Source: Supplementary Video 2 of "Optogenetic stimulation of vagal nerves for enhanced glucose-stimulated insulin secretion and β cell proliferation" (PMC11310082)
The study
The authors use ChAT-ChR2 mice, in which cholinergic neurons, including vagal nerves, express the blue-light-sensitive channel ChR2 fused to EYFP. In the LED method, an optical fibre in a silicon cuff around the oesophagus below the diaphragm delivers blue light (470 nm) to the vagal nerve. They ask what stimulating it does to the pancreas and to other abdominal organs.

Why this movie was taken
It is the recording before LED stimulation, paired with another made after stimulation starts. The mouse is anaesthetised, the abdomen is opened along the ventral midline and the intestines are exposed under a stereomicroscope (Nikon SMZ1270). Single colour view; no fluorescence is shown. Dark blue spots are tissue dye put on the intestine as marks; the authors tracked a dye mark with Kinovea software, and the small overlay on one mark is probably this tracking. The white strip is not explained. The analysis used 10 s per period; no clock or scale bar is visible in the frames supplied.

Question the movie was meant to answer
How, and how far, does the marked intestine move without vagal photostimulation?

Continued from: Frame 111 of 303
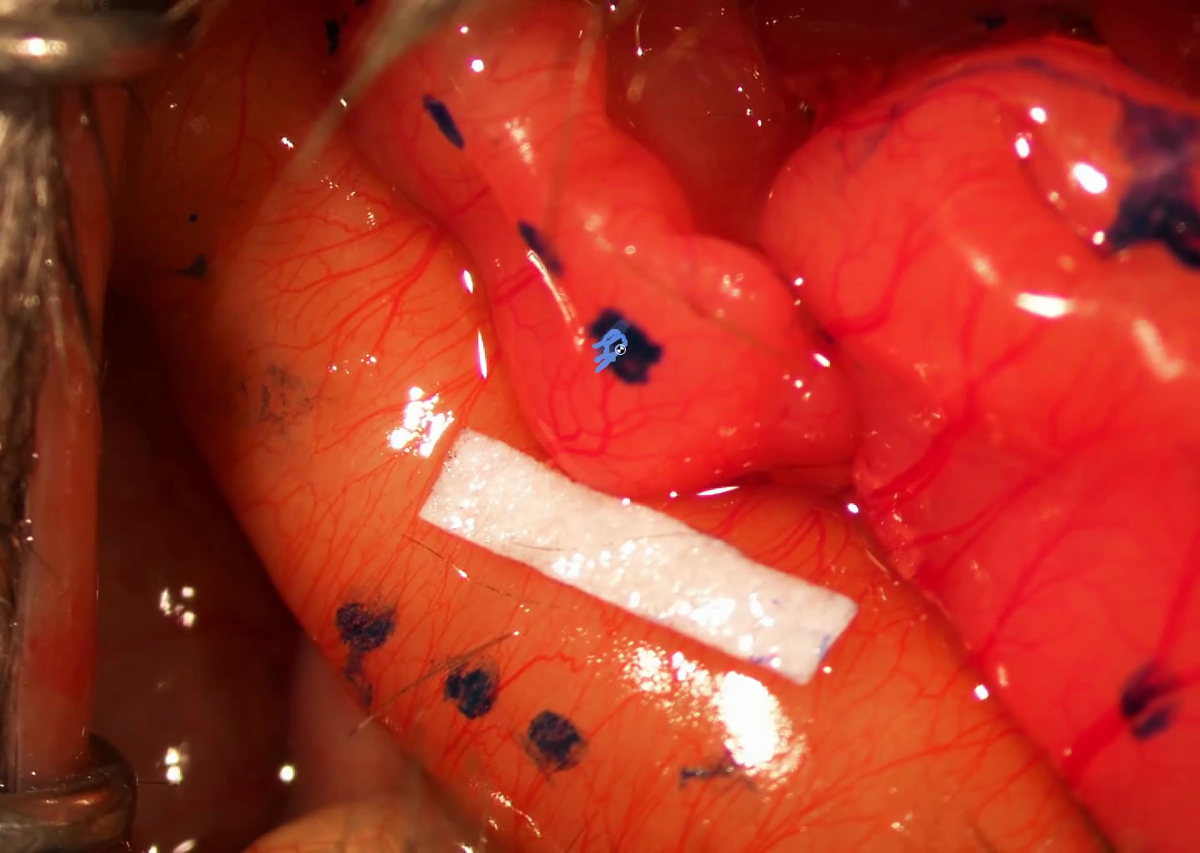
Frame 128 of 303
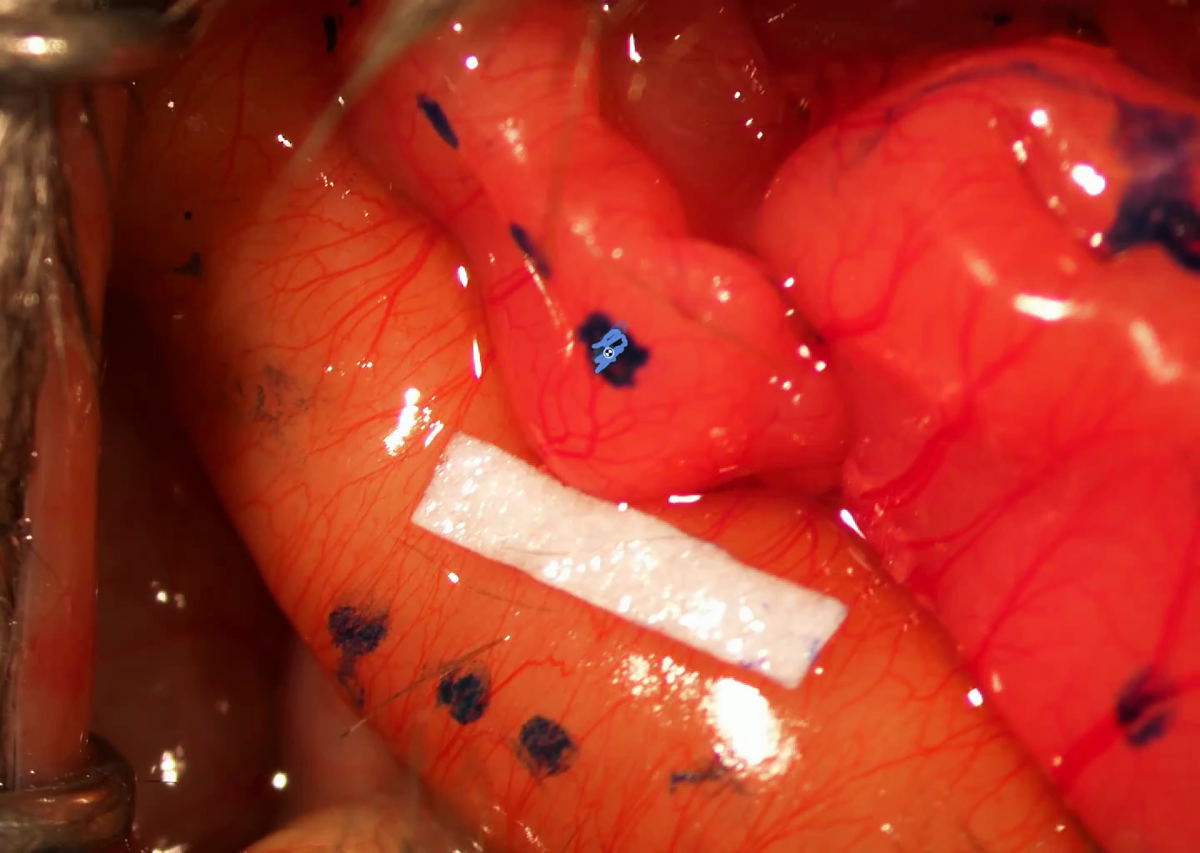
The gut rests, then takes another brief push, again probably a breath. All loops stay almost still to frame 122, are displaced together at frame 125, and have largely swung back by 128. This displacement comes about 24 frames after the last peak, and the spacing of three successive pushes is now nearly constant, which strengthens breathing as the driver over irregular gut contraction.

The return is incomplete sideways. The wide loop, the strip and the redder loops remain slightly shifted toward the fixed retractor, possibly because the recoil is unfinished at 128. In the tracked loop, the two lower marks and the free bend move about twice as far as the uppermost mark, repeating the earlier gradient. The spacing between marks is unchanged, so the loop probably pivots about a more tethered upper end rather than shortening its longitudinal muscle. No constriction forms, so the tracked mark's displacement without light is still mainly passive.

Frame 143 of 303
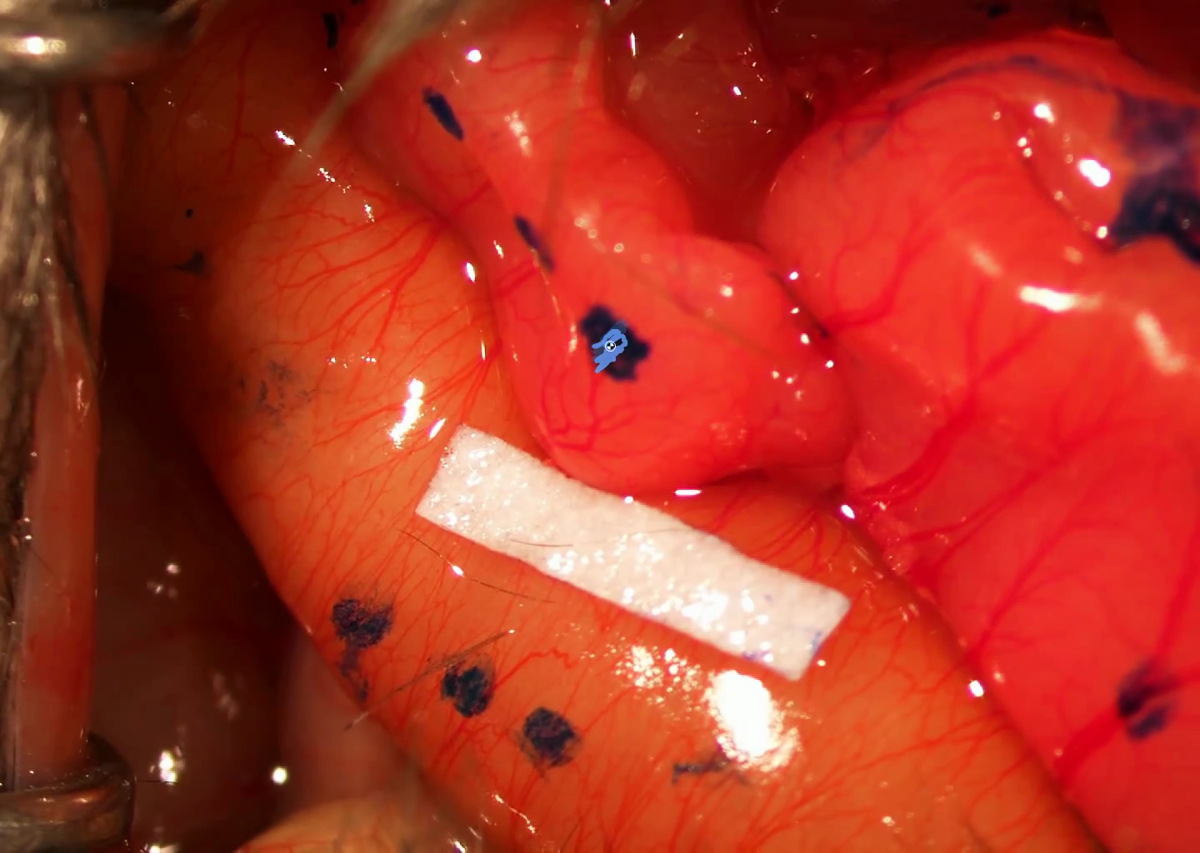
The gut finishes recoiling from the last push, then lies almost still apart from a slow common creep, probably in the pause between breaths. From frame 128 to about 131 both redder loops, the wide loop and the strip on it shift together by a similar small amount, away from the retractor. They do not regain their former places: the wide loop and the tracked mark both rest nearer the retractor than they did before the push. The sideways offset I noted at 128 was therefore partly unfinished recoil and partly a lasting displacement.

All three marks on the tracked loop share this return, with spacing changing by only 1-2%, so the pivoting seen during the pushes is weak in the final recoil, and longitudinal muscle does not visibly shorten.

At the assumed 10 s span, nearly 5 s have now passed. In unanaesthetised mice the proximal small intestine contracts at a slow-wave frequency of about 40 per minute, one cycle every 1.5 s or so (PMC7817771), so about three cycles have probably gone by without a visible contraction ring. Pacemaker cells may still be active, but enteric excitation seems too weak to bring the muscle to a strong contraction.

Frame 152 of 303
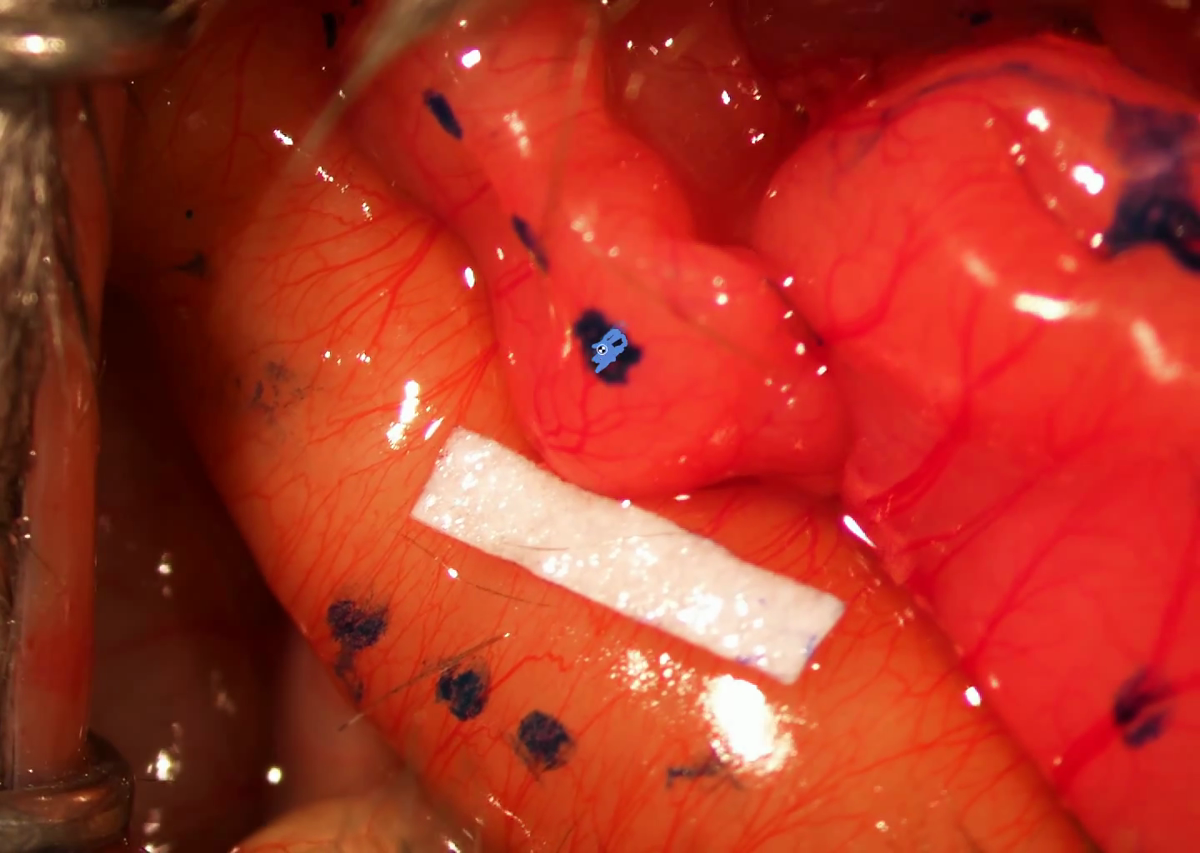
The gut takes another brief push, almost certainly from the breathing rhythm, and its own muscle still does not visibly contract. The loops stay still to about frame 145, the bulging loop then slides toward the tracked loop and the white strip, peaks near frame 149, and has recovered most of that excursion by 152. Peaks near 101, 125 and 149 now repeat about every 24 frames, a regularity that irregular enteric motor activity would be unlikely to produce.

The bulging loop again travels farthest, while the tracked mark and wide loop move less and are still displaced at 152, probably because recoil is unfinished. Along the tracked loop the uppermost mark travels a little over half as far as the tracked one and is already back in place at 152, while the two lower marks are still returning. The spacing changes by only 1-2%, supporting a pivot about a more tethered upper end rather than longitudinal shortening. The loop's indentation looks slightly sharper, so this crease is probably passive folding under pressure rather than circular-muscle tone.

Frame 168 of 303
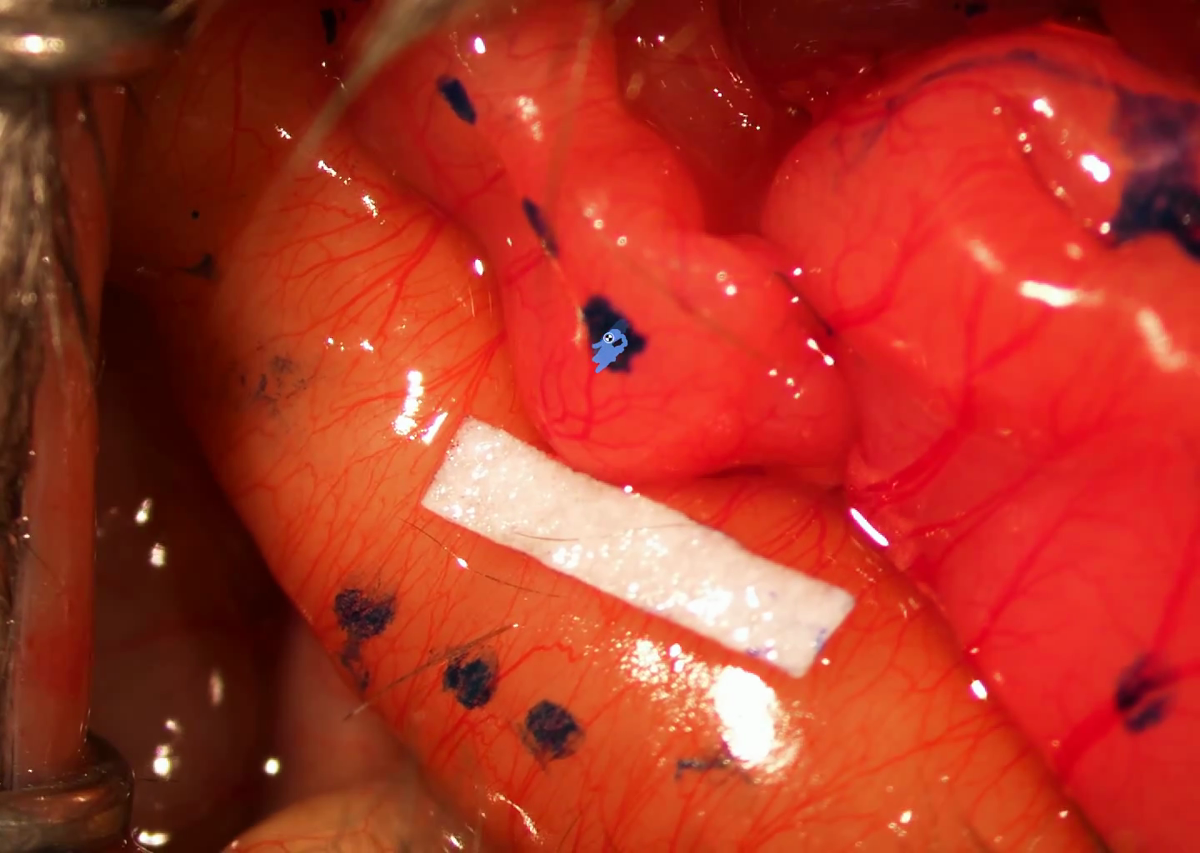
The gut recoils from the breath and then keeps drifting slowly through the pause, a movement that breathing does not drive directly. Most of the return is over by about frame 157, when the wide loop with its strip and the redder loops have shifted back together. All the loops then continue to creep in the direction the tracked loop took earlier, and by 168 they lie past their places before the breath. The next push is due near 173.

The tracked loop's uppermost mark creeps farthest, about twice as far as the tracked mark during the pause. My earlier picture of a firmly tethered upper end is therefore too simple. The distance between the two upper marks falls by about 2-3% while the lower pair hardly changes. Tilting could do this, and the dye marks' own outlines widen slightly as if the wall were turning, but weak longitudinal shortening upstream fits as well.

Because neighbouring loops share the creep, a common cause such as hidden bowel, changing tone nearby or settling on the mesentery is likelier than a contraction confined to the tracked loop. Its crease persists without sharpening or travelling as a ring.

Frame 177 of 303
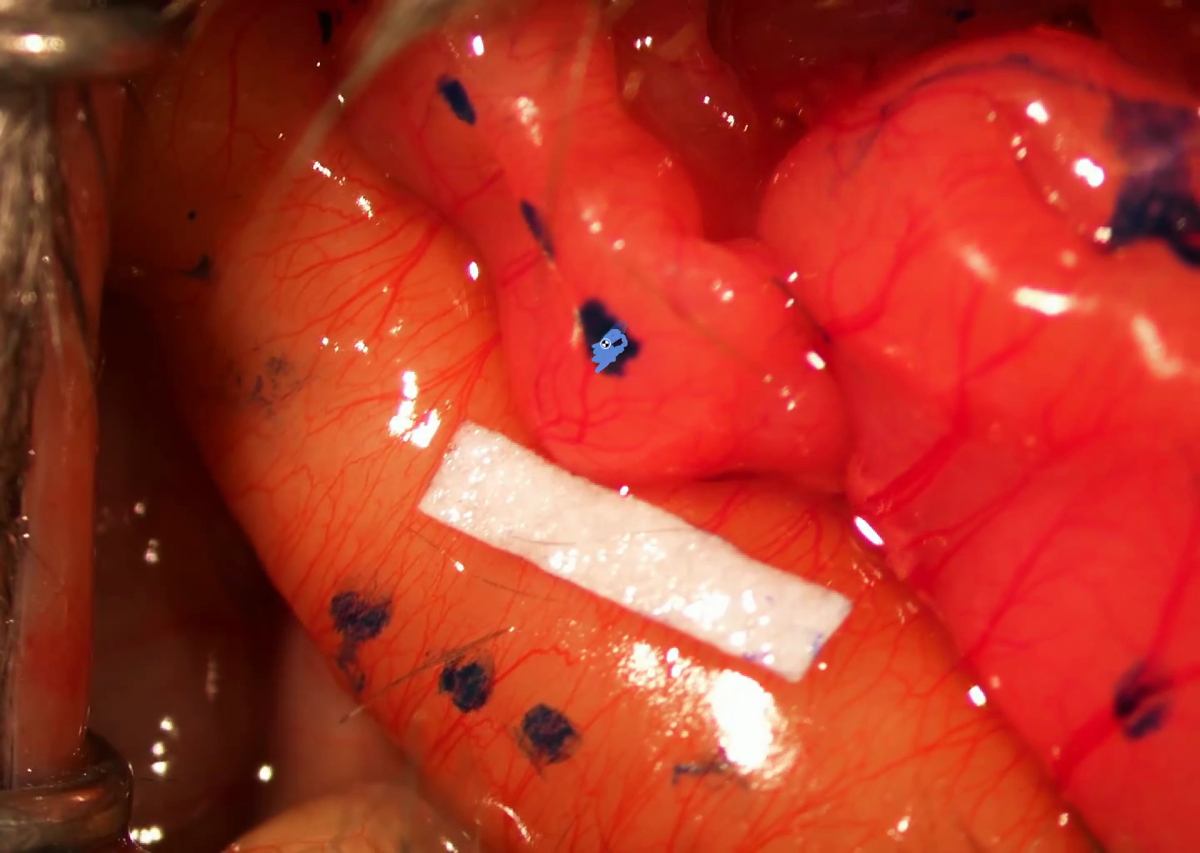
The gut is pushed once more by what is almost certainly the diaphragm, and the timing was predictable. The loops are still at 168-169, start moving by 171, peak near 174 and are partly back by 177. That is 25 frames after the last peak, matching the expected breath.

The pulse's speed also argues against gut muscle. At the assumed 10 s span it rises in under a fifth of a second, whereas smooth muscle must first raise calcium and phosphorylate its myosin, so intestinal contractions generally take longer to build and relax. Skeletal muscle such as the diaphragm acts this fast.

The bulging loop recoils more of its excursion than the wide loop. On the tracked loop, the uppermost mark barely moves at 177 while the lower two remain slightly displaced, with spacing changed by under 1%, so tilting still fits better than longitudinal shortening. The crease is slightly sharper again during the push, which supports passive folding, perhaps added to steady tone.

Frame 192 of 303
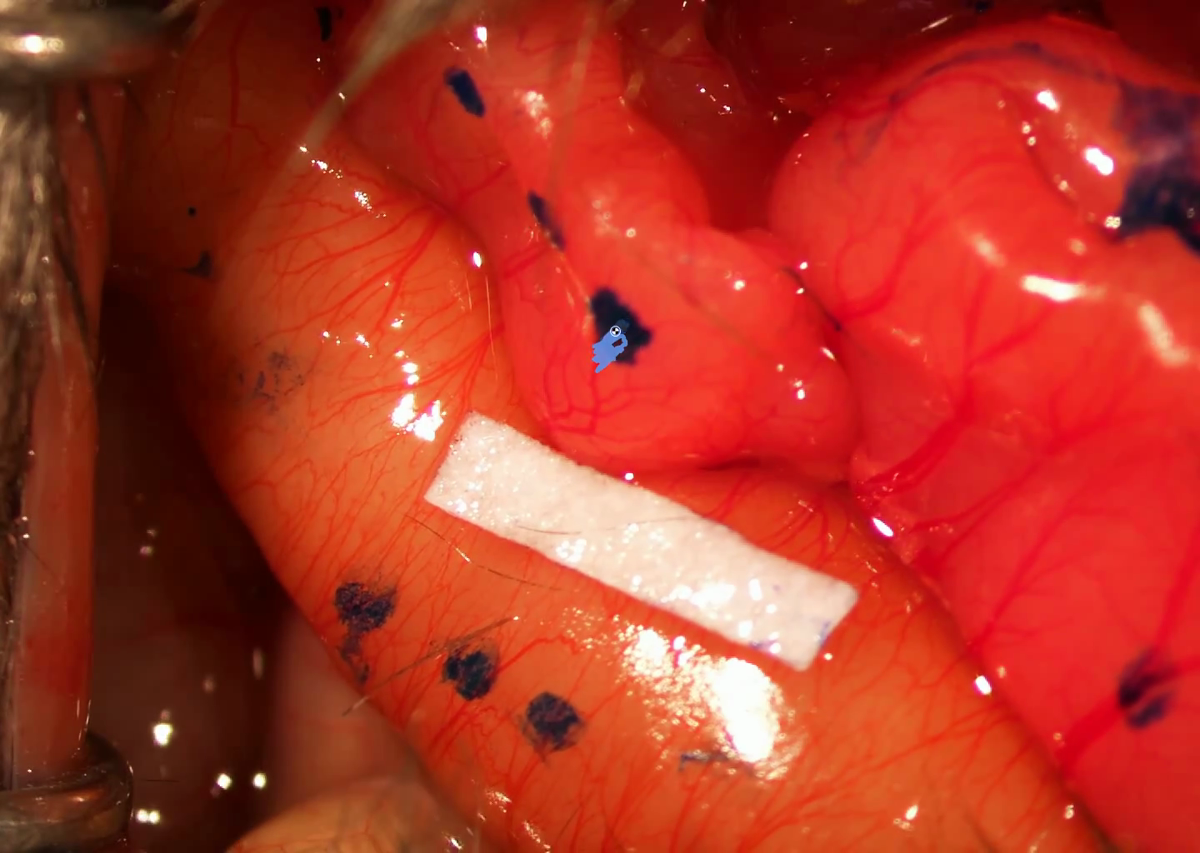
The gut recoils from the breath past its old resting place and settles farther along its slow drift, with no contraction ring. Most of the return is over by about frame 182, when the wide loop with its strip, the bulging loop and the tracked loop have moved back together. After that they creep a little more in the same direction to 192, with the next push expected near 198-199.

Every loop now rests beyond its place before this breath, the tracked loop's marks slightly farther than the wide loop's. A drift shared by neighbouring loops points to something that moves them all, such as unseen bowel changing tone or the loops settling on the mesentery, more than to a contraction of the marked wall. All three marks on the tracked loop travel about equally, and their spacing changes by about 1% or less, so the loop is carried as a unit and longitudinal muscle does not visibly shorten. Because the uppermost mark now moves as far as the others, a fixed pivot there is again unlikely.

The crease persists at rest, so breathing pressure alone explains it poorly. A lasting fold or weak circular-muscle tone are both possible.

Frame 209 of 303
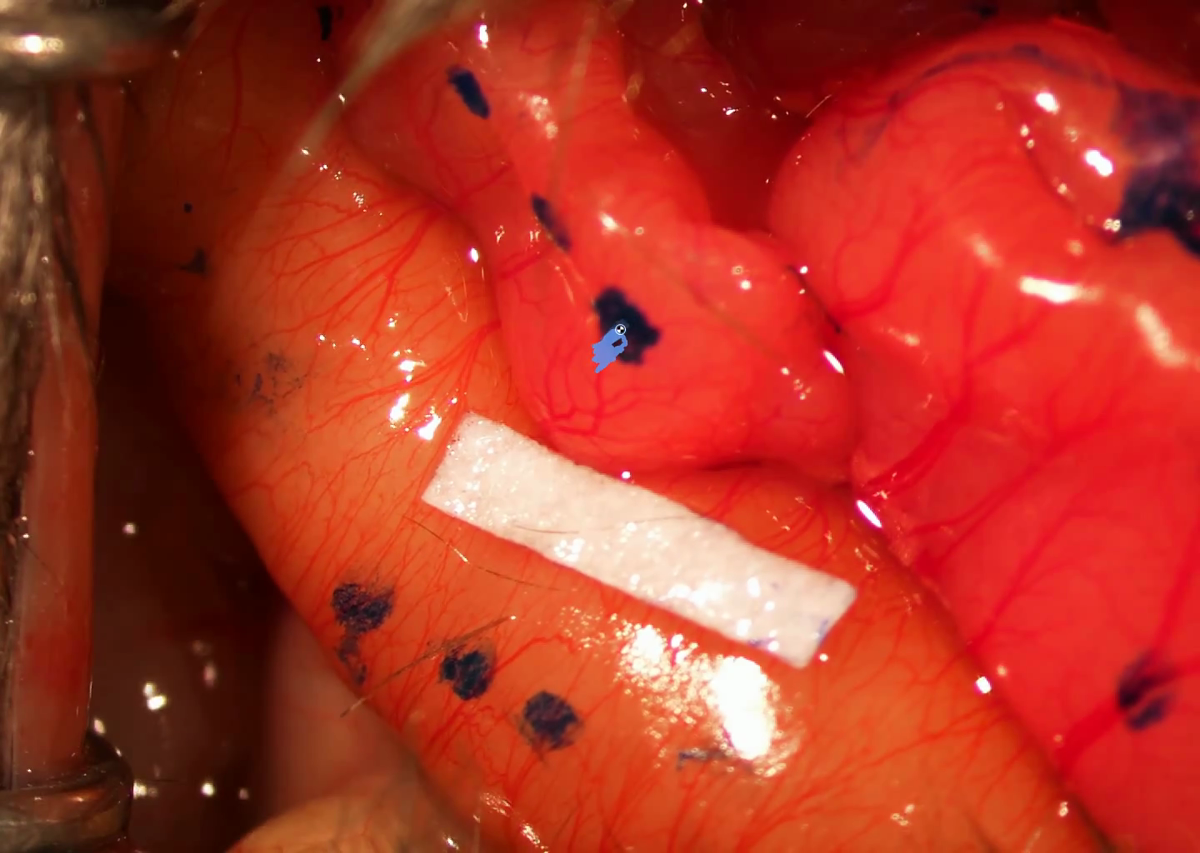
The tracked loop adds a slow movement of its own after a breath has passed. The push due at 198-199 arrives on time: the loops are still at 195, the wide loop and tracked mark are displaced together at 198, and most of the return is done by 201. From about 203 to 209, in what should be the expiratory pause, the tracked mark creeps away from the wide loop, whose own marks hold almost still.

All three marks on the tracked loop end shifted the same way, the tracked one slightly farthest, and their spacing barely changes. Meanwhile the loop's free end looks slightly drawn in toward the tracked mark. The wall could be rolling, or longitudinal muscle beyond the marks could be weakly shortening, where the dye row would not report it. No ring constriction forms. This timing makes weak, light-independent motility more plausible than breathing alone, though sliding contents or slow mesenteric settling could also do it.

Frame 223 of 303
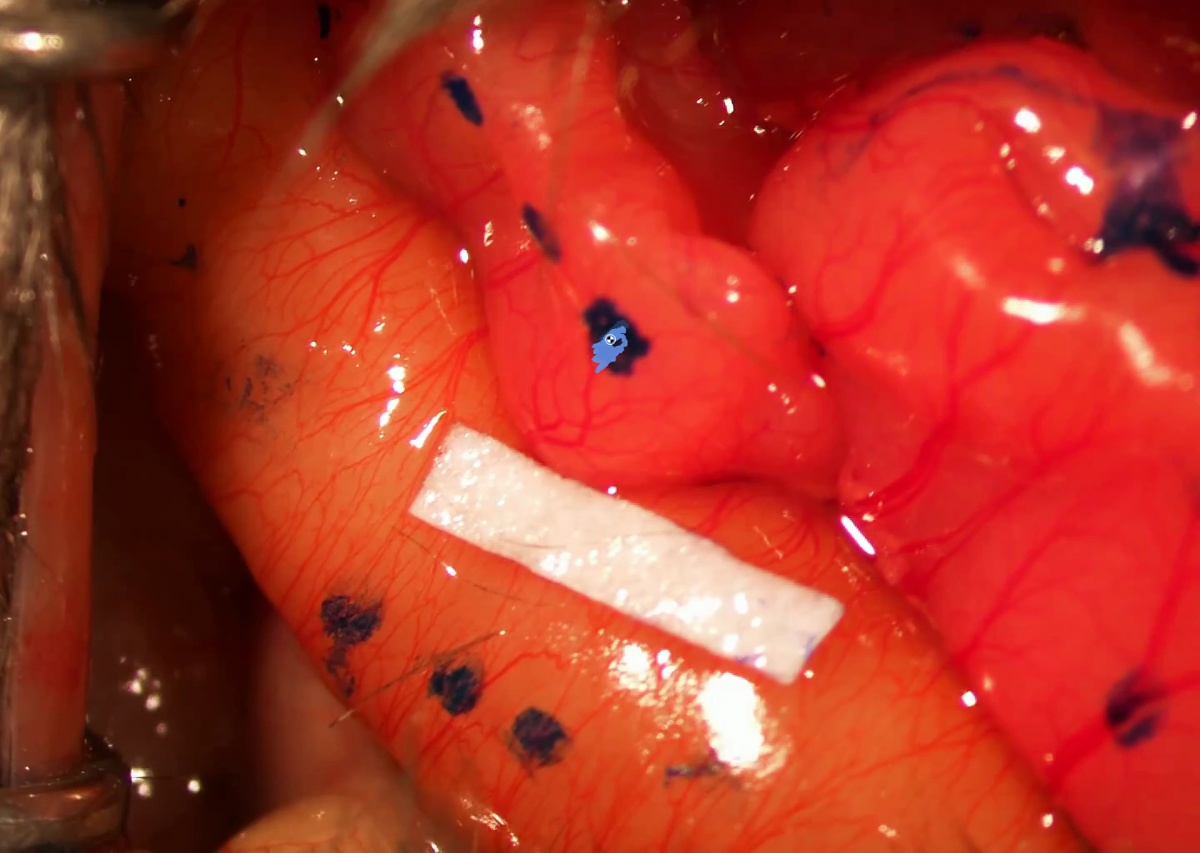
The gut completes its pause between breaths and is then pushed again, on schedule, without a visible contraction. All loops hold almost still from 209 to 218, begin moving by 221 and are strongly displaced at 223, about 25 frames after the push near 198. This frame is probably at or near the peak, so the recoil is still to come.

The slow creep of the tracked mark seen up to 209 does not continue through the rest of the pause. That makes my last note's case for light-independent motility weaker: a developing contraction would probably have kept building, whereas a loop settling on its mesentery could simply stop.

During the push, the bulging loop travels farthest, and the wide loop moves at least as far as the tracked mark. The tracked loop's upper mark lags slightly, leaving the marks about 1% farther apart, the opposite of longitudinal shortening and consistent with slight stretch or tilt. No constriction ring forms.

